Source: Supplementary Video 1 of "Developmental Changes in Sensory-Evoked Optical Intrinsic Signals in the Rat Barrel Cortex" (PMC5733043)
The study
The authors image the barrel cortex of urethane-anaesthetised Wistar rats of different ages through the skull while deflecting one whisker, and ask what blood-related changes and tissue light scattering each contribute to the optical intrinsic signal (OIS).

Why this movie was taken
To compare two ways of lighting the cortex of a postnatal day 6 rat with infrared (IR) light. No dye is used. Left, transmitted light (diode below the head); right, reflected light (diodes above). Top: grey-scale OIS maps, -0.1 to 0.1%; the red dashed outline marks the D1 barrel region. Bottom: OIS averaged in that region over 20 trials; the full trace is always drawn and a red vertical line marks the current time. Traces are inverted: upward means darkening, downward brightening; the maps appear to use the same sign. Black bar: 10 s whisker stimulation from time 0. The clock runs from -5.0 to 59.6 s, about 0.2 s per frame. Scale bar 1.0 mm.

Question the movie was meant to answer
How does the signal in the D1 region change around whisker stimulation, and how do the two lighting modes compare in direction and timing?

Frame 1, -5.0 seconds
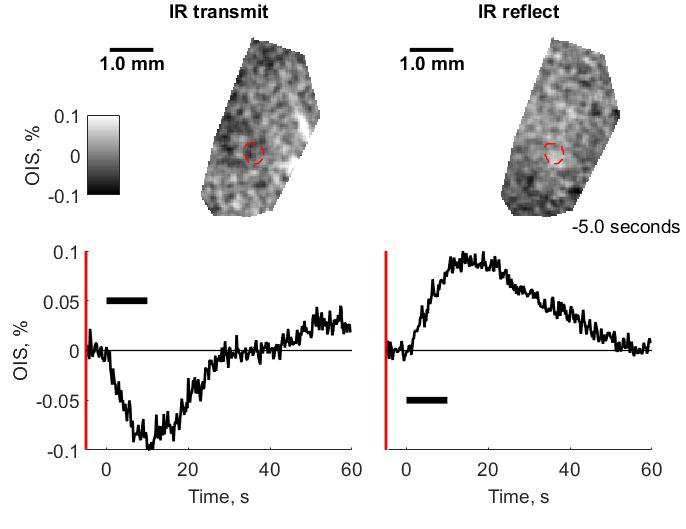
The system is the barrel cortex of a six-day-old rat, where each whisker has its own cluster of layer 4 neurons. Deflecting the D1 whisker should drive trigeminal and thalamic relay neurons, whose axons release glutamate in the D1 barrel. Known work suggests two routes from that activity to an optical signal. Active tissue changes its blood volume and oxygenation, which alters haemoglobin absorption. Ion and water movement into neurons and glia can also swell cells, shrink the extracellular space and reduce scattering. In neonatal rat barrel cortex the first seconds of such signals are attributed mainly to scattering, with a slower blood response following (PMC8099888).

The two lighting modes help separate these routes: added absorption should darken both, whereas reduced scattering should let more light through and send less back. The full traces, drawn in advance, already diverge after time 0, downward (brightening) in transmission and upward (darkening) in reflection.

Now, five seconds before stimulation, the D1 region is unstimulated and both traces sit close to zero. In the maps, though, D1 is already lighter than its surroundings in reflection and slightly darker in transmission, and light, branching, vessel-like strips run along one cortical margin in transmission. None of this can answer a whisker not yet moved. Each point in the maps is probably shown relative to its own average over the whole recording, so these contrasts mark the resting state, and a response should be judged as a change from them.

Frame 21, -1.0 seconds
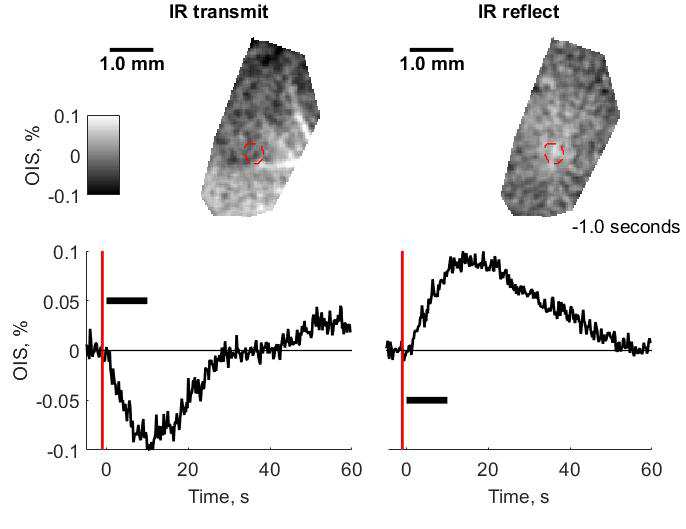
The D1 column is still at rest one second before the whisker moves. Both regional traces stay within their noise around zero, so neither scattering nor absorption there has shifted consistently. D1 also keeps its resting contrast, lighter than its neighbours in reflection and slightly darker in transmission. That flat baseline matters: any sustained departure after time 0 can be credited to the sensory input rather than to a drift already under way in D1.

The surrounding tissue is less steady in transmission. A shallow gradient builds across the cortex, with the far end darkening and the end beyond D1 lightening. The narrow, branching strips along the margin, one of which reaches close to D1, hold nearly the same contrast throughout these seconds. Their shape suggests blood vessels, and their steadiness suggests stable blood content at rest. Reflection shows no matching strips. Transmitted light crosses the whole head, so it may pick up vessels that reflected light does not show, and small head movements or uneven lighting could produce the gradient. None of this follows a barrel's outline, and it precedes stimulation, so it is not an evoked response.

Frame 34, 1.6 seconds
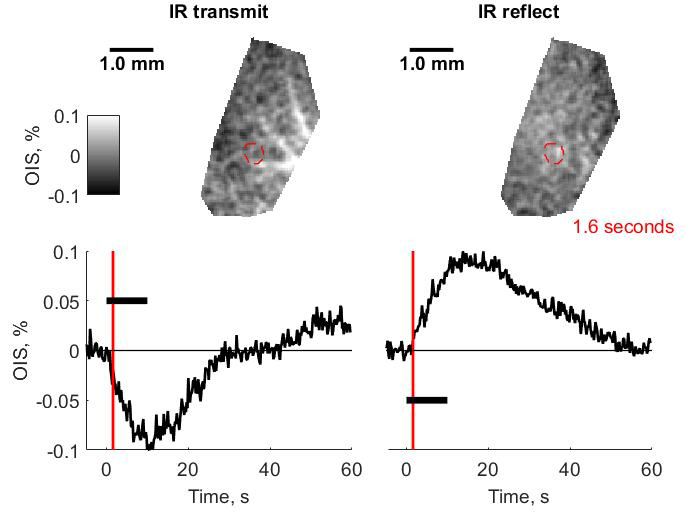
The D1 column has begun to respond: the whisker has been moving for 1.6 s, and transmitted light through the region has risen clearly, its inverted trace falling to about -0.024%, beyond the baseline noise. The reflected signal is only just leaving zero toward darkening, so transmission leads by roughly half a second to a second. An onset about one second into stimulation is typical of rats this age (PMC8099888). Whisker input is known to reach cortex within tens of milliseconds, so this slow build-up is not the spikes themselves. It probably reflects accumulating ion and water uptake by active neurons and glia, which lowers scattering. Added haemoglobin absorption alone would not brighten transmission.

The lead may arise because transmitted light samples deeper tissue, including layer 4, although noise makes its exact size uncertain. D1 has lost its slight resting darkness in transmission and still looks light in reflection, where it has barely left its resting contrast, so neither map yet shows a clear response patch. Tissue just around D1 has not shifted measurably, and the branching, vessel-like strips remain as light as before stimulation, so the first change is local to the column and the vessels have not yet followed.

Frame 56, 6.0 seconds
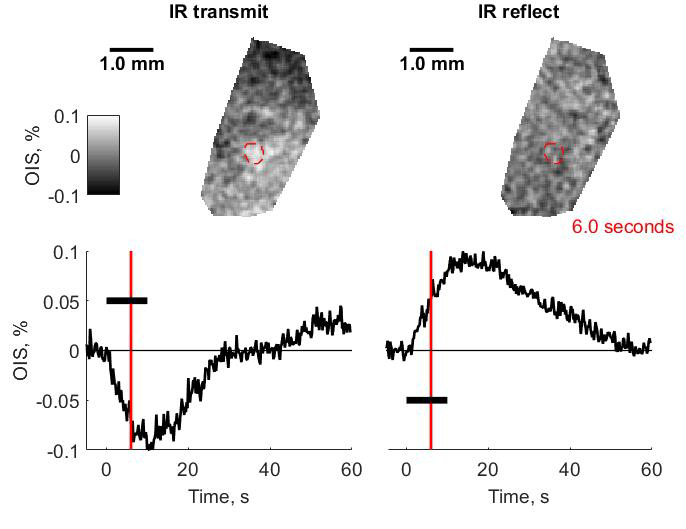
The D1 column keeps moving away from rest while the whisker is stimulated. In the traces, transmission brightening grows from about -0.025% to -0.07% and reflection darkening reaches roughly 0.055%, with neither levelling off. The two now change at similar rates in opposite directions, which favours falling scattering as the dominant process, because a haemoglobin change alone should move both the same way. Firing neurons and potassium-buffering glia are probably taking up ions and water faster than they can clear them, so swelling accumulates over seconds. D1 is becoming lighter in the transmission map and darker in reflection, opposite to the inverted traces, so the maps show uninverted brightness.

Two other responses start in this interval. From about 2-3 s the vessel-like branches beside D1 begin to darken in transmission, by roughly 0.03% by 6 s, after staying flat before stimulation. That timing suggests a blood response to the whisker, probably vessels filling, which starts later than the change in the column; they fade from view because they are losing their resting lightness. A smaller site about 1 mm from D1 also starts to lighten in transmission and darken in reflection, faintly as yet, as if a second cell group were being driven.

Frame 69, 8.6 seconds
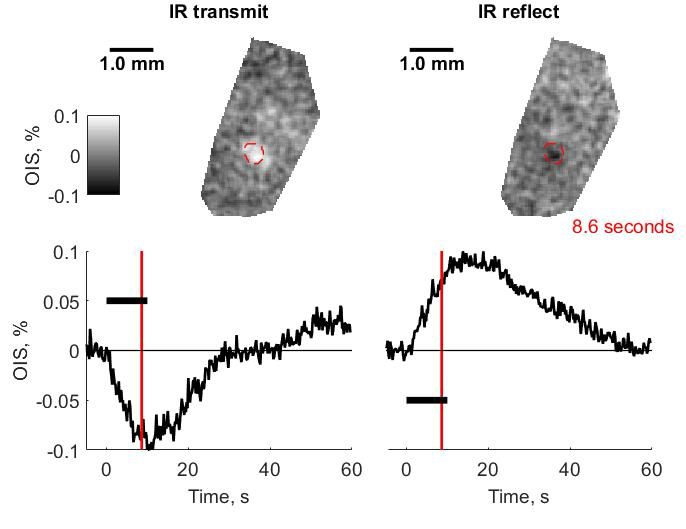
The D1 column now answers as a confined patch. Tissue in and around the outline stands out lighter in transmission, about 0.5 mm across at half height once the resting map is allowed for, and darker in reflection over a slightly wider 0.65 mm. Opposite signs at the same site fit cell swelling and reduced scattering within the column activated by the whisker. The background gradient in transmission keeps fluctuating and is weak now, yet the patch persists, so it is not part of that drift.

A second, smaller spot about 1 mm from D1 does the same at around half the size, lighter in transmission and darker in reflection by about 0.04-0.05%. It is probably another cortical site receiving this whisker's input. In mice a single whisker already activates the secondary somatosensory area in the first days of life (PMC9172289), but another whisker's column is possible, and this movie cannot identify it.

Transmission brightening now hovers near -0.08%, while reflection darkening, after a brief spike, still climbs to about 0.07%. Swelling may be nearing a balance with clearance. Alternatively, slowly growing absorption could offset the transmission gain while adding to the reflection darkening. The vessel-like branches, darkening steadily in transmission and now about 0.05% below rest, make added blood plausible.

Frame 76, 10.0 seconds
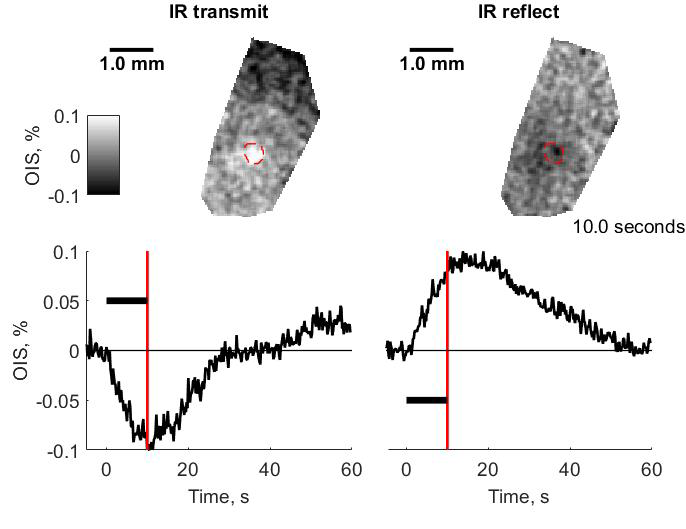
The D1 column reaches the end of its ten seconds of input with the response still present. Transmission brightening is near -0.09% in the inverted trace and reflection darkening about 0.08%, with the transmission patch still about one barrel wide. Ions and water taken up during firing probably leave cells only over seconds, so the end of whisker movement should not clear the swelling at once. The second site 1 mm away is also near its maximum in both modes, as expected if it shares the same drive.

The further deepening in transmission weakens my suggestion that swelling was nearing a balance. However, at 10.0 s the whole half of the transmission map around D1 lightens as the far end darkens abruptly. A change that wide and sudden is more likely background than a spreading barrel response, and it may exaggerate this last dip. Reflection shows a fainter darkening around D1 that has grown steadily since the whisker started moving, which drift would not be expected to do; it could be weak activity in neighbouring barrels, local blood or scattered-light blur. The vessel-like branches have darkened by nearly 0.06% in transmission alone. So falling scattering in the column and a slower blood response in nearby vessels probably now run together.

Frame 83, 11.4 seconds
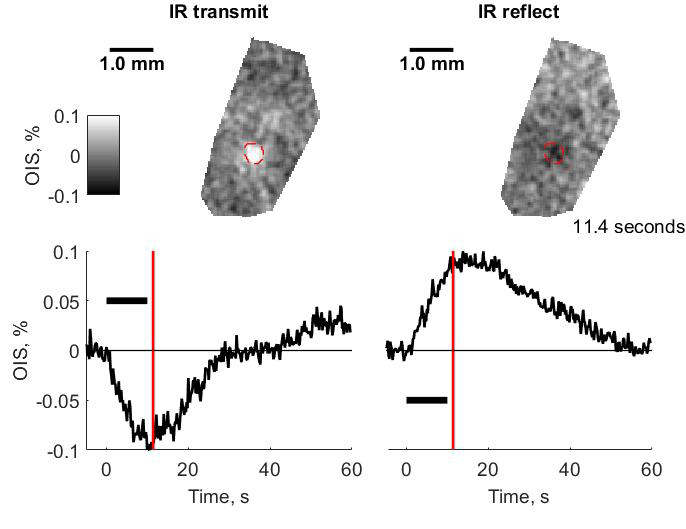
The D1 column holds its response near maximum more than a second after the whisker stops, so the optical change outlasts its sensory drive. Transmission brightening sits at its extreme, close to -0.1% in the inverted trace, and is just starting to ease, while reflection darkening edges up to about 0.09%. Swollen neurons and glia probably still hold the ions and water gained during stimulation, since pumps and cotransporters are known to need seconds to restore them.

The transmission gradient comes and goes within fractions of a second and is weak now, yet D1 remains almost as bright, with surrounding tissue back near mid-grey. My suggestion that background exaggerated the 10 s dip therefore looks less likely: most of that peak belongs to the column. In reflection, a fainter dark halo persists around D1, favouring weak neighbouring activity, local blood changes or scattered-light blur over momentary drift. The offset in peak timing could also reflect slower haemoglobin absorption, but this interval is too short to tell.

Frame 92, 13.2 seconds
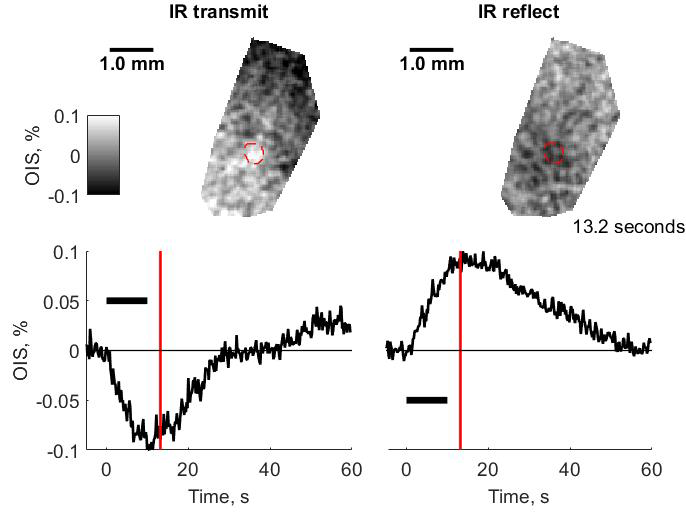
The D1 column has passed its peak in transmission but not in reflection, so the two signals are beginning to separate. About three seconds after the whisker stopped, the inverted transmission trace has eased from near -0.1% to about -0.08%, while reflection darkening holds around 0.09%. Measured against the tissue just around it, D1 has lost about a fifth of its transmission brightening and almost none of its reflection darkening. Active cells are probably starting to pump out ions and lose water, restoring scattering. If scattering alone were recovering, reflection should ease too. Its plateau therefore hints at a slower haemoglobin absorption rise, opposing transmission brightening while sustaining reflection darkening, although different sampling depths could also desynchronise the modes. The vessel-like branches beside D1 support the first reading: in transmission they keep darkening after the whisker stops, to almost 0.08% below rest.

The transmission patch weakens for a single frame at 12.2 s, by about a third, while D1 stays dark in reflection; cells would hardly shrink and reswell that fast, so this is background fluctuation. The broad gradient is strong again at 13.2 s, and D1 blends into lighter tissue.

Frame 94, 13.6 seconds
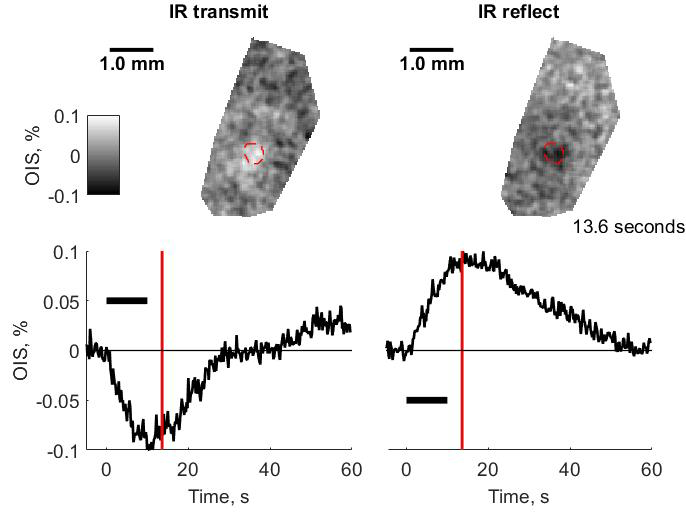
The D1 column keeps its response essentially unchanged over these 0.4 s, more than three seconds after the whisker stopped. The inverted transmission trace stays near -0.08% and reflection darkening near 0.09%, with any difference within noise, so the cells have probably not yet cleared most of the swelling.

The surrounding tissue changes far more. The broad transmission gradient largely collapses within 0.2 s, leaving D1 as a light patch on a more even background, while the same site in reflection is a compact dark core with a fainter surround. Swelling and water clearance would hardly reverse across millimetres that quickly, so the gradient more likely comes from lighting, small head movements, or breathing- or heartbeat-linked blood shifts. That D1 persists without it supports a local change in the column and fits reduced scattering. This interval is too short to test whether slower haemoglobin absorption is sustaining the reflection plateau.

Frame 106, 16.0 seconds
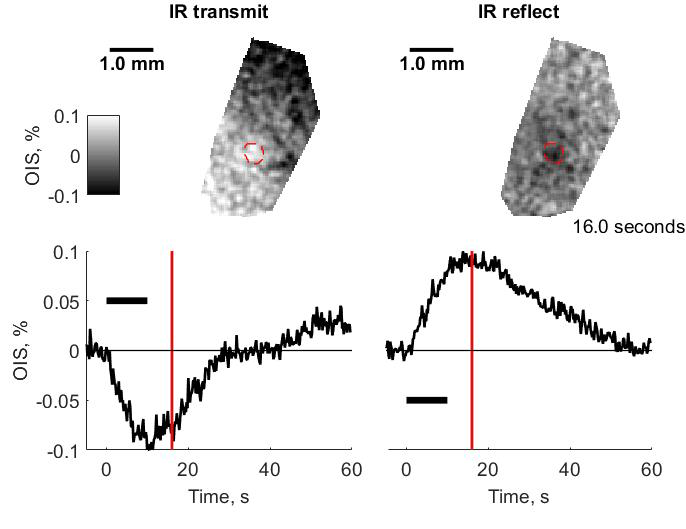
The D1 column holds most of its response six seconds after the whisker stopped, showing how slowly this young cortex returns to rest. The inverted transmission trace hovers around -0.07 to -0.08%, and reflection darkening stays near 0.09%, with D1 a compact light patch in transmission and a dark core in reflection. Swollen cells probably still hold much of their extra water; immature ion pumps and glial potassium clearance could slow recovery, though this movie cannot test that.

The vessel-like branches that were light at rest now appear as dark lines in transmission, running toward D1 from the margin. They have darkened by about 0.08% and are levelling off, several seconds after the column itself peaked. The likeliest cause is more blood, and so more absorption, in vessels near the active tissue; movement of a vessel's shadow would usually leave a light edge beside the dark one, and none is seen.

At about 16 s the transmission gradient returns abruptly, lightening the tissue around D1 and darkening the far end, as the regional trace briefly dips toward -0.09%. Reflection shows no matching shift, so background probably causes the dip rather than renewed swelling. It also hides part of the transmission recovery: relative to nearby tissue D1 stays below its peak, and the two signals remain separated.

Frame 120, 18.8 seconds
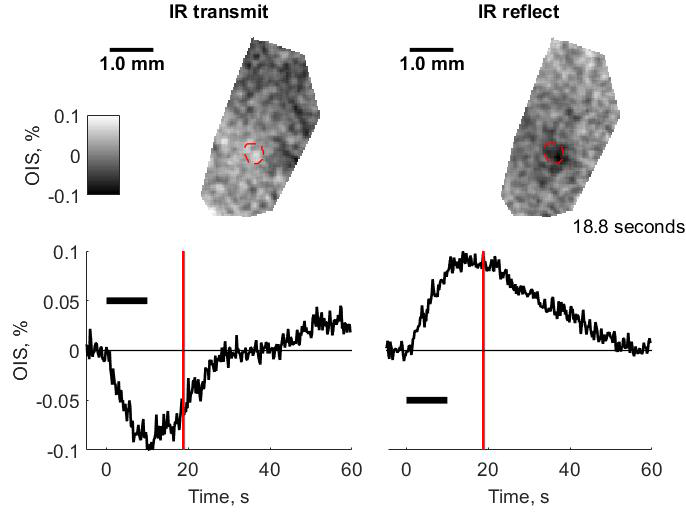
The D1 column shows a clearer recovery in transmitted light, nearly nine seconds after the whisker stopped, while its reflected signal barely moves. The inverted transmission trace eases from roughly -0.08% to -0.06%, but reflection darkening stays near 0.09% and the dark core persists. Neurons and glia are probably shedding water as ion gradients are restored, which would raise scattering again. That alone should also reduce the reflection darkening, so a slower absorption rise from local blood may be holding it up. Deeper tissue recovering before superficial tissue would look similar.

The broad transmission gradient is strongest at about 17 s and then fades, which could account for part of the trace's rise. Yet D1 also fades relative to the tissue right beside it, to less than half of its peak contrast, so the decline is local. The second site 1 mm away behaves the same way and more sharply: its light spot in transmission has nearly gone, while its dark spot in reflection remains. Two separate sites showing one mismatch points to a shared process rather than a chance drift at D1. The vessel-like branches meanwhile stay fully dark in transmission, which fits lingering extra blood.

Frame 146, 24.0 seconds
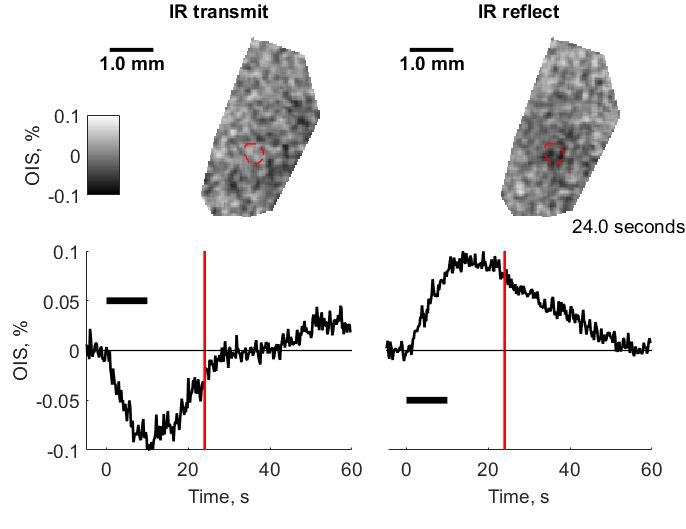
The D1 column is now losing its transmitted-light response quickly, while its reflected response has only begun to decline. By 24 s the inverted transmission trace has recovered to about -0.03%, roughly a third of its peak, whereas reflection darkening has left its plateau only in the last couple of seconds and still sits near 0.075%. Neurons and glia are probably shedding water and restoring scattering, but scattering alone should bring both modes back in proportion. The widening mismatch strengthens the case for a slower haemoglobin absorption rise, although different sampling depths remain possible.

The vessel-like branches give more direct support. In transmission they are at their darkest around 19-23 s, about 0.085% below rest relative to neighbouring tissue. The same branches were light before stimulation, so they have reversed since the whisker moved, on a slower course than the column. That is what extra blood in larger vessels would do, although their absence in reflection is unexplained.

Most of the transmission recovery happens while the background gradient still lightens the tissue around D1, which would oppose it, so the decline is probably local. When the gradient vanishes at 24 s, D1 barely stands out in transmission, yet a weaker dark core remains in reflection.

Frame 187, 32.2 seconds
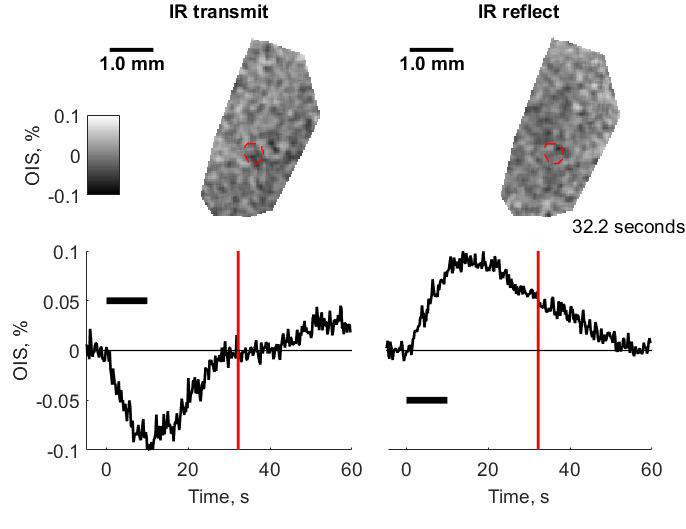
The D1 column looks recovered in transmitted light but not in reflected light, so the tissue is not yet back at rest. The inverted transmission trace climbs from about -0.03% to near zero by roughly 28-29 s and then levels off, while reflection darkening falls more gradually, from about 0.075% to 0.05%, still over half its peak. Zero transmission need not mean that scattering is restored: remaining cell swelling, which brightens transmission, may be cancelled by added haemoglobin absorption, which darkens it, while both darken reflection. Simple scattering recovery would not leave this mismatch, although different sampling depths or a slow baseline drift could contribute.

The light D1 patch is gone from transmission, and reflection keeps only a faint, patchy dark core. A small dark spot inside D1 in transmission at 32.2 s is no darker than D1 was at rest, so it marks the return to rest rather than net darkening. The vessel-like branches stay dark until about 29 s and then begin to lighten, still about 0.06% below their resting level in transmission. Vessels that remain fuller of blood than at rest fit the slow reflected recovery better than scattering alone.

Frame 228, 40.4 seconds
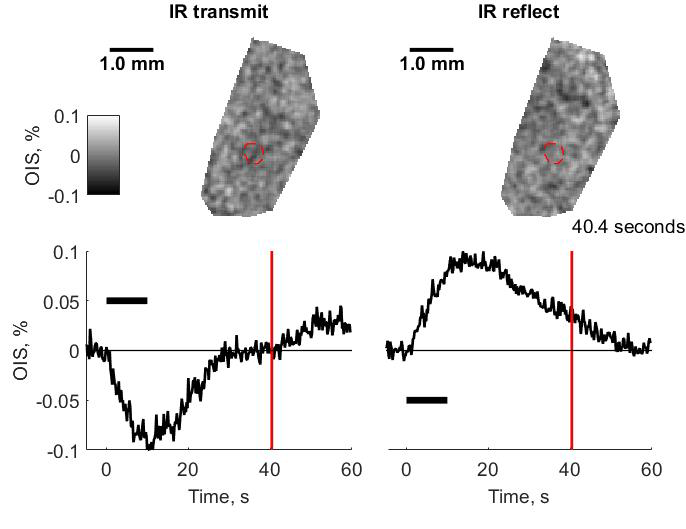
The D1 column keeps relaxing in reflected light while its transmitted signal stays at rest, so recovery continues 30 s after the whisker stopped. Reflection darkening falls from about 0.05% to 0.035%, while transmission hovers within noise of zero. If swelling and added haemoglobin absorption are cancelling in transmission, both must now be shrinking roughly in step: cells restoring ions and water as local blood returns to rest. The vessel-like branches beside D1 do lighten over these seconds, from about 0.06% to 0.045-0.05% below rest in transmission, so the blood side of that balance is moving the right way. Deeper tissue may instead have recovered already while superficial tissue lags, or a slow drift may contribute, so the cause is not settled.

The reflected core no longer stands out from mottled tissue by 40.4 s. That does not mean it has recovered: D1 was lighter than its neighbours at rest, so blending in is a halfway state, as its trace shows. In transmission, D1 again looks slightly dark, as it did before stimulation, and a wider darkening around it near 39 s quickly fades, so neither shows sustained net absorption in D1.

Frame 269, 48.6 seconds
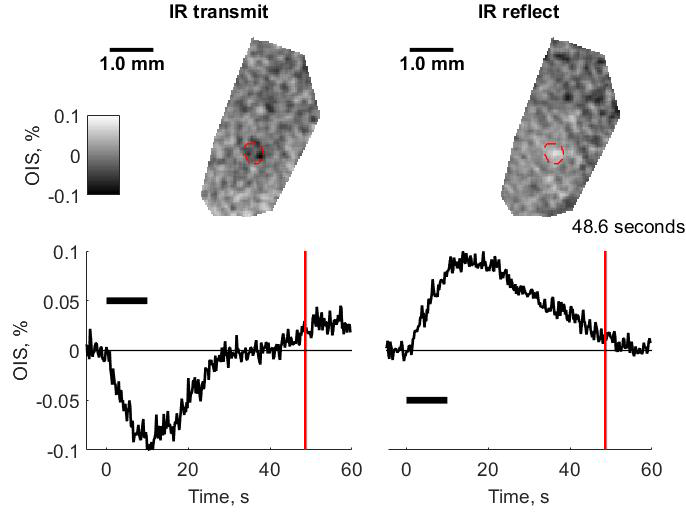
The D1 column nears rest in reflected light while its transmitted light falls slightly below rest. Transmission drifts from about zero to 0.02% darkening as reflection darkening falls from about 0.035% to 0.013%. The opposite shifts suggest scattering is still rising as neurons and glia lose their remaining extra water. Yet both traces now sit on the darkening side of zero, which is what a small leftover rise in absorption predicts once the swelling that opposed it in transmission has gone. The vessel-like branches, still about 0.045% darker than at rest in transmission, agree with lingering extra blood. Slow drift could contribute.

D1 is regaining the look it had before stimulation, darker than its neighbours in transmission and lighter in reflection from about 44 s. In reflection this light patch has not yet reached its resting strength, so it is recovery in progress and not an overshoot. In transmission D1 has become somewhat darker than it was at rest. Cell shrinkage past rest would have to make reflection lighter than at rest as well, and it has not.

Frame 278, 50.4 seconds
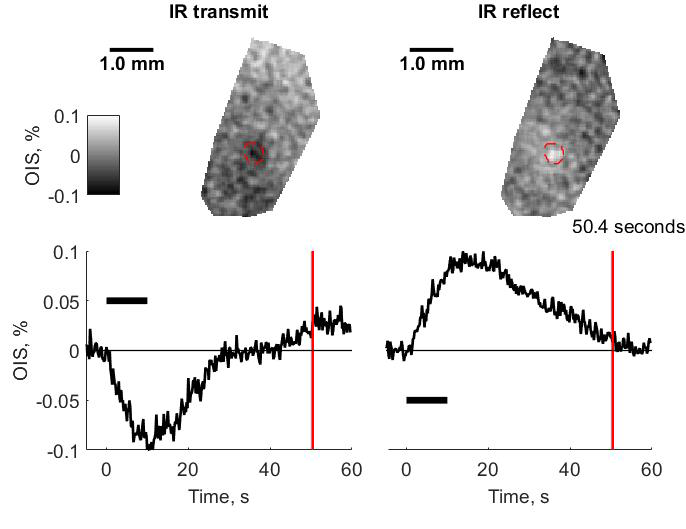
The D1 column is almost back to rest in reflection and slightly below rest in transmission, about 40 s after the whisker stopped. Its traces change little, with transmission near 0.025% darkening and reflection near 0.01%. The barrel-sized site darker than its neighbours in transmission and lighter in reflection is the same contrast it had before stimulation, so the pair of patches shows a return toward rest and not a reversed response. In reflection the patch is still no lighter than it was at rest, which argues against cells shrinking past their resting volume. Since both traces remain on the darkening side, a small residue of added blood absorption explains them more simply, and the vessel-like branches are still darker than at rest.

The broad transmission gradient now darkens the tissue around D1 and lightens the far end, the opposite of its usual direction before and during stimulation. Tissue just outside D1 darkens along with it, so part of the transmission trace is regional background and not a response of the column.

